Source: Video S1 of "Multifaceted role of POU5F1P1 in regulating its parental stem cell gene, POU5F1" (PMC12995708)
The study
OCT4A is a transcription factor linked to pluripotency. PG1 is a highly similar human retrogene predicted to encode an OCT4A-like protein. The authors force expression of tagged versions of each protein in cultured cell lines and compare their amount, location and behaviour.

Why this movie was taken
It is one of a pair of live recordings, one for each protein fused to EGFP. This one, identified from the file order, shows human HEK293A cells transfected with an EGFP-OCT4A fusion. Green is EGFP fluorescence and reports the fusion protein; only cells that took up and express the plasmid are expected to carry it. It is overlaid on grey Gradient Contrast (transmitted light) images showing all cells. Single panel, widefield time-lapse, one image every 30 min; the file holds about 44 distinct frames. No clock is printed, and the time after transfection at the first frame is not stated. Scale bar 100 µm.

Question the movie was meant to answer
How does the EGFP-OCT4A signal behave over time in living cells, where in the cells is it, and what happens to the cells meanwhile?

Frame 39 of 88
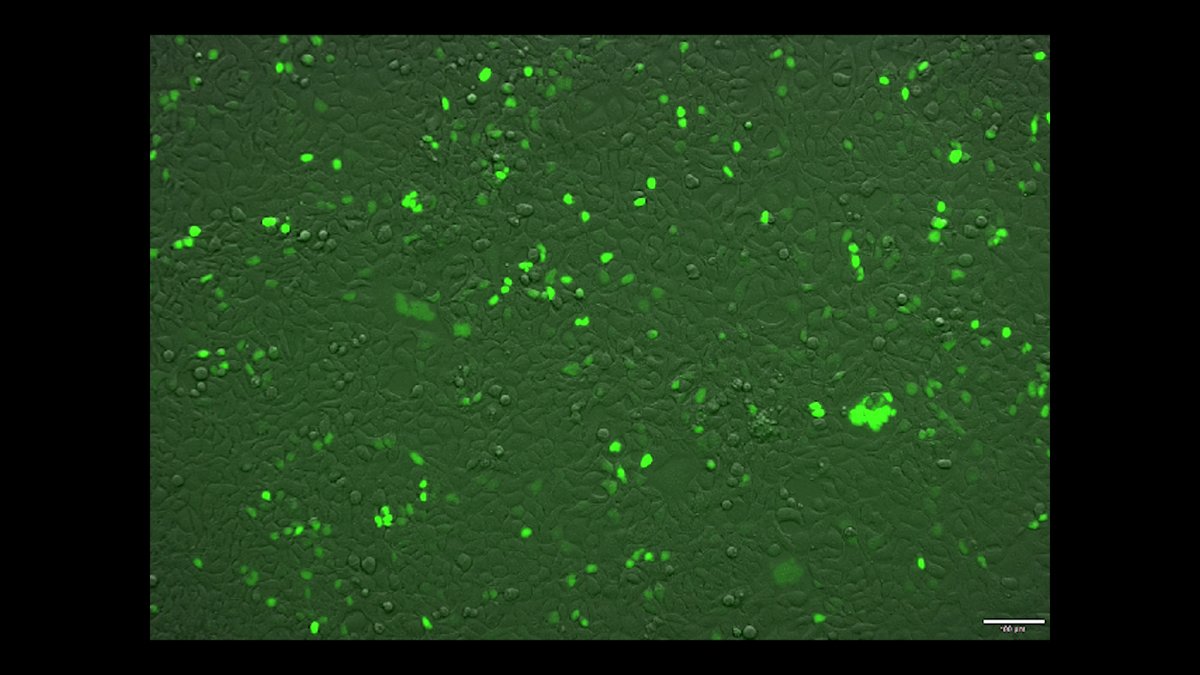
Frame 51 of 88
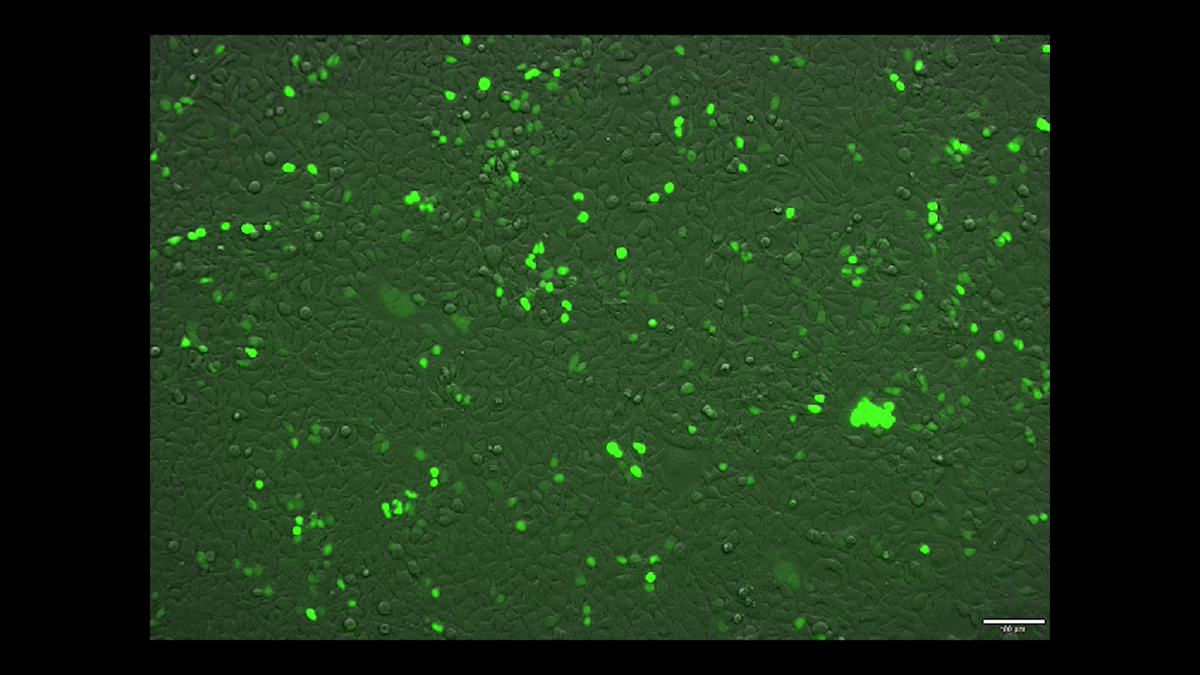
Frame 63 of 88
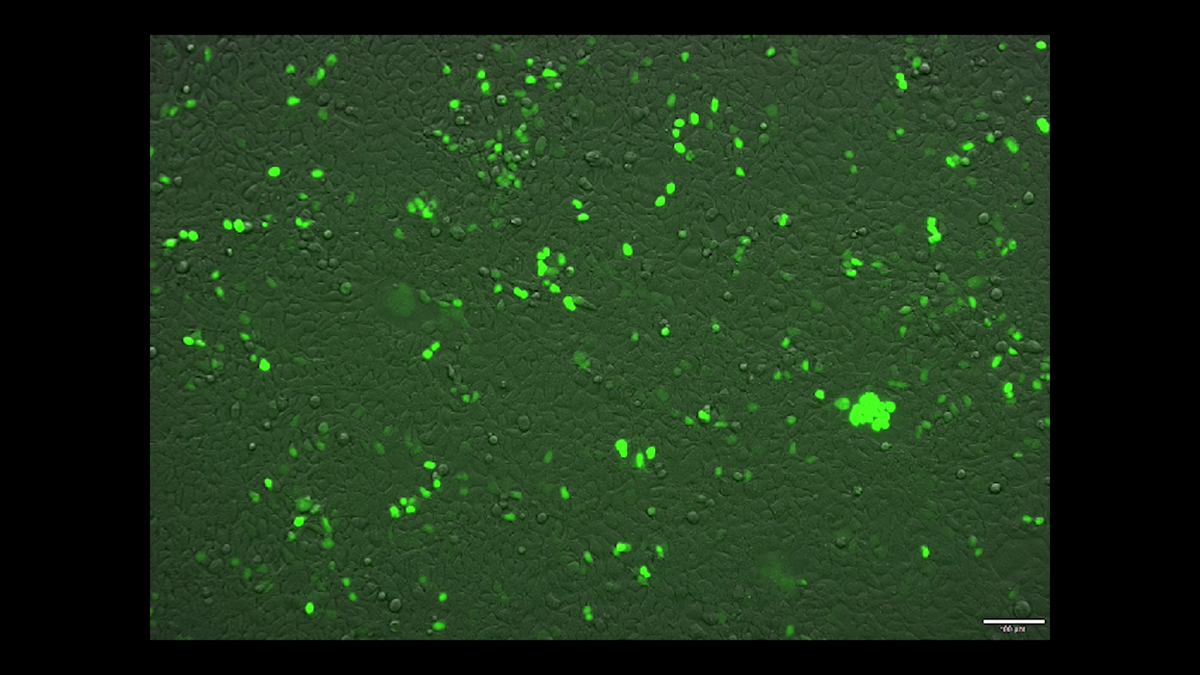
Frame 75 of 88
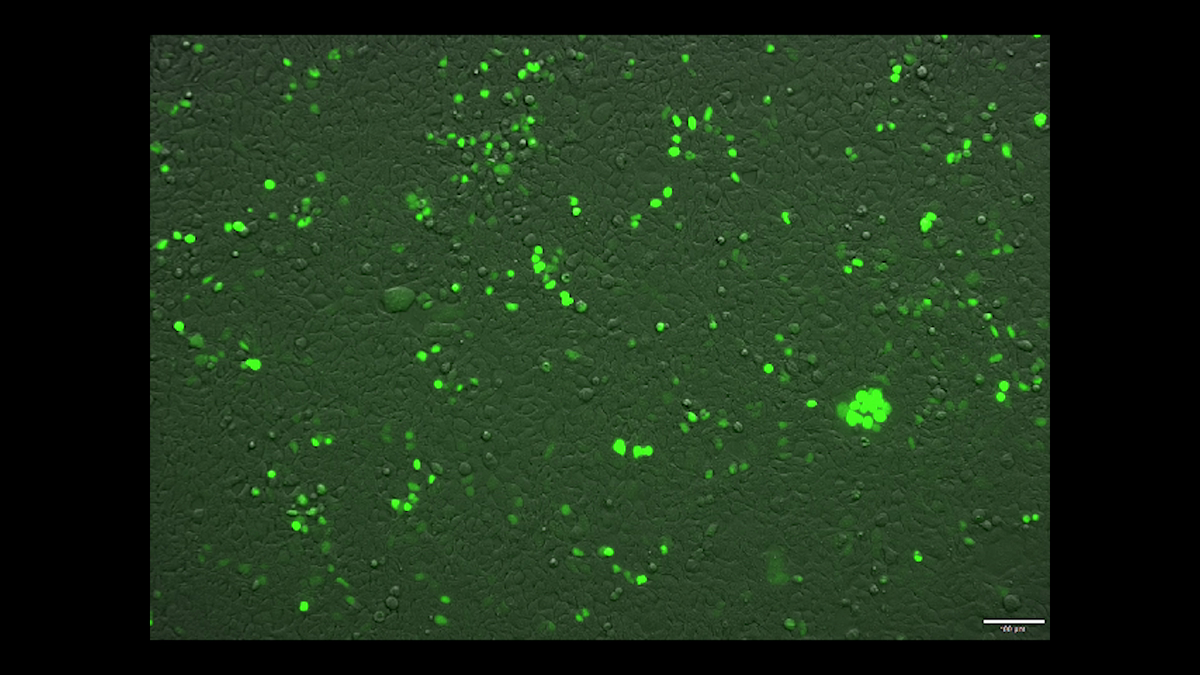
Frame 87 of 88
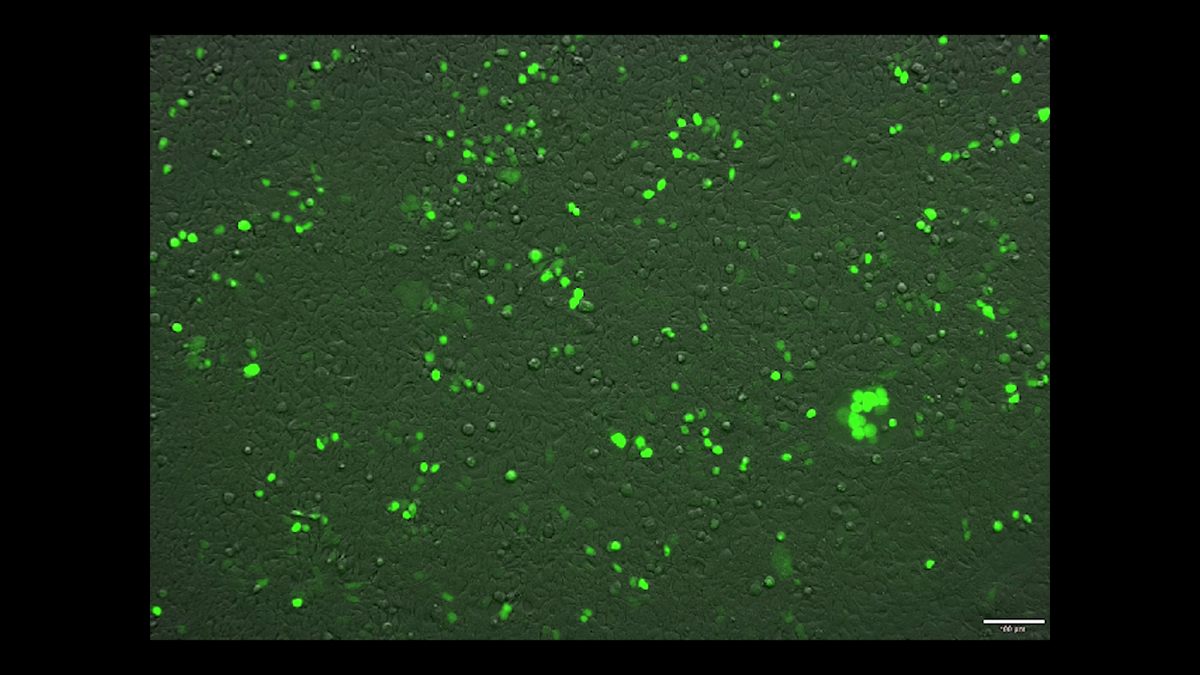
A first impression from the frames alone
Nucleus-sized lobes of the giant form a rosette that opens into an arc around a signal-poor centre. Seen: a saturated mass resolves into about eight to ten round lobes (frames 67-75), then a central pocket opens and the lobes form a C-shaped arc (frames 79-87) without scattering. Known: in syncytia, microtubules and clustered centrosomes can gather nuclei into rings around an organelle-rich centre. Inference: the pocket may be a shared centrosome and Golgi region, so the giant would be an organised multinucleate cell and not a heap of bright cells. The earlier granular body in a signal-poor pocket (frames 35-42) could be a different structure.

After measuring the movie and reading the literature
Giant cell's clumped nuclei open into an arc
In one giant human cell making a glowing form of OCT4A, a tight pile of roughly a dozen nucleus-sized bright bodies loosened over about eight hours into a C-shape around a gap about one nucleus wide; they probably share one cell, but nothing in the movie shows that a hidden structure arranges them.

Late in the EGFP-OCT4A movie one exceptionally bright body stands out. In this one cell I confirm the change the first reader described. A compact, display-saturated mass at frames 53-61 resolves into round lobes by 67-71, encloses a gap at 71-79, and opens into a C by 83-87. Images are stored twice, so this takes about 8 h. The enclosed hole grows from nothing to about 170 square micrometres at frame 77 at one threshold; the final gap is about 20 micrometres wide. The lobes, roughly 11-13, stay together and are nucleus-sized or larger. Clipping makes the count approximate and hides earlier structure.

What cannot be tested here: no stain marks nuclei, membrane, centrosome or Golgi, and no drug was used. Cause is therefore inferred.

Is it one cell? Probably. Around the lobes the transmitted-light image is unusually smooth: at six images between frames 77 and 87, none of the 28-37 ordinary bright nuclei had surroundings as smooth. Before frame 77 the contrast was weaker (4-21% of controls as smooth). One outer border is visible and none between lobes, though thin membranes could be missed.

Is the gap an organising centre? Nothing shows it. At 85-87 the gap matches cytoplasm outside the lobes; at 77-81 it is brighter, as glare would give. In a crude model of randomly stuck discs, a gap one nucleus wide is common (28-53%). An enclosed hole is less common (4-12%), which speaks somewhat for organisation. Projected area rose 47%, partly from a joining lobe, fitting nuclei that unstack. I favour a loosening pile (70%) over active arrangement (15%).

Three edge lobes dim while much of the core stays clipped. One is a bright neighbour that was already dimming before contact. Unequal brightness for hours counts against free exchange in one cytoplasm and leaves a heap of separate cells possible (10%). Earlier, a cell rounds at frame 19, a blebbing body is there at 21, and green rises at 27-31, so origin by failed division, fusion or engulfment is open.

A second, dim giant made no ring. The only other movie, PG1, showed no lobed mass in sampled frames, but its signal is weak.

The paper's Fig. 5F plots only positive-cell counts and mean intensity; keyword reading of text and supplement found no multinucleate cells. Live imaging of giant cancer cells already shows nuclei reorganising into a rosette (PMC9957731). What is left is one timed example of a cluster opening into a C: real, modest, and a new case of a known kind.

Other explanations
1) Nuclei actively arranged round a shared centrosome/Golgi (first reader's idea): about 15%. For: gap enclosed before it opens, uncommon in the random model (4-12%); nuclei stay clustered. Against: gap level is explained by glare and plain cytoplasm, final gap size is common by chance, gap moves off to the side. No marker, not testable here.
2) Heap or tight colony of separate bright cells: about 10%. For: unequal brightness for hours; the left lobe is an outsider that joins and may lie above or below. Against: unusually smooth common territory, no borders between lobes.
3) One continuous polylobed nucleus: about 5%. For: lobes touch and clipping hides joints. Against: dark clefts, independent dimming and movement.
4) Display or focus artefact: under 2%. Clipping does hide lobes before 67, so their 'resolving' is partly a brightness effect; but the gap and C appear at several thresholds over successive images.

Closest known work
Nearest opened: PMC9957731 (passages), live imaging of polyploid giant cancer cells; after division without cytokinesis a multinucleated cell undergoes nuclear reorganisation and shows a rosette and morula-like form. Same: live rosette of nuclei in one giant cell. Left as new here: only one example in HEK293A with EGFP-OCT4A, with a timed opening of the cluster into a C and unequal dimming of edge lobes; the passages read do not describe these. PMC2788420 (opened, passages): PEG-fused muscle/U2OS cells in which centrosome proteins move to nuclear surfaces; bears on mechanism, not rings. Seen only as search results, not opened: PMC9035892 (review of multinucleated giant cells including Langhans type; their horseshoe nuclei are textbook knowledge), PMC2669054 (live multinucleation in myxofibrosarcoma), PMC8322210 (PRL3-induced giant cells co-expressing OCT4, mainly by incomplete cytokinesis).

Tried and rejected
First crops missed the giant. Watershed counts merged lobes under clipping; LoG counts are used as approximate only. The inscribed-circle measure picked edge notches or dim lobes in several frames (and early frames of). The angular-gap measure stayed at 0-40 degrees because dim lobes fill the sector, so it did not detect the C; solidity and the empty circle did. A looser ring in the upper field is made of widely spaced ordinary nuclei and is not the same event. An earlier wording that the pocket equals other cytoplasm at all times was dropped: at 77-81 it is brighter.

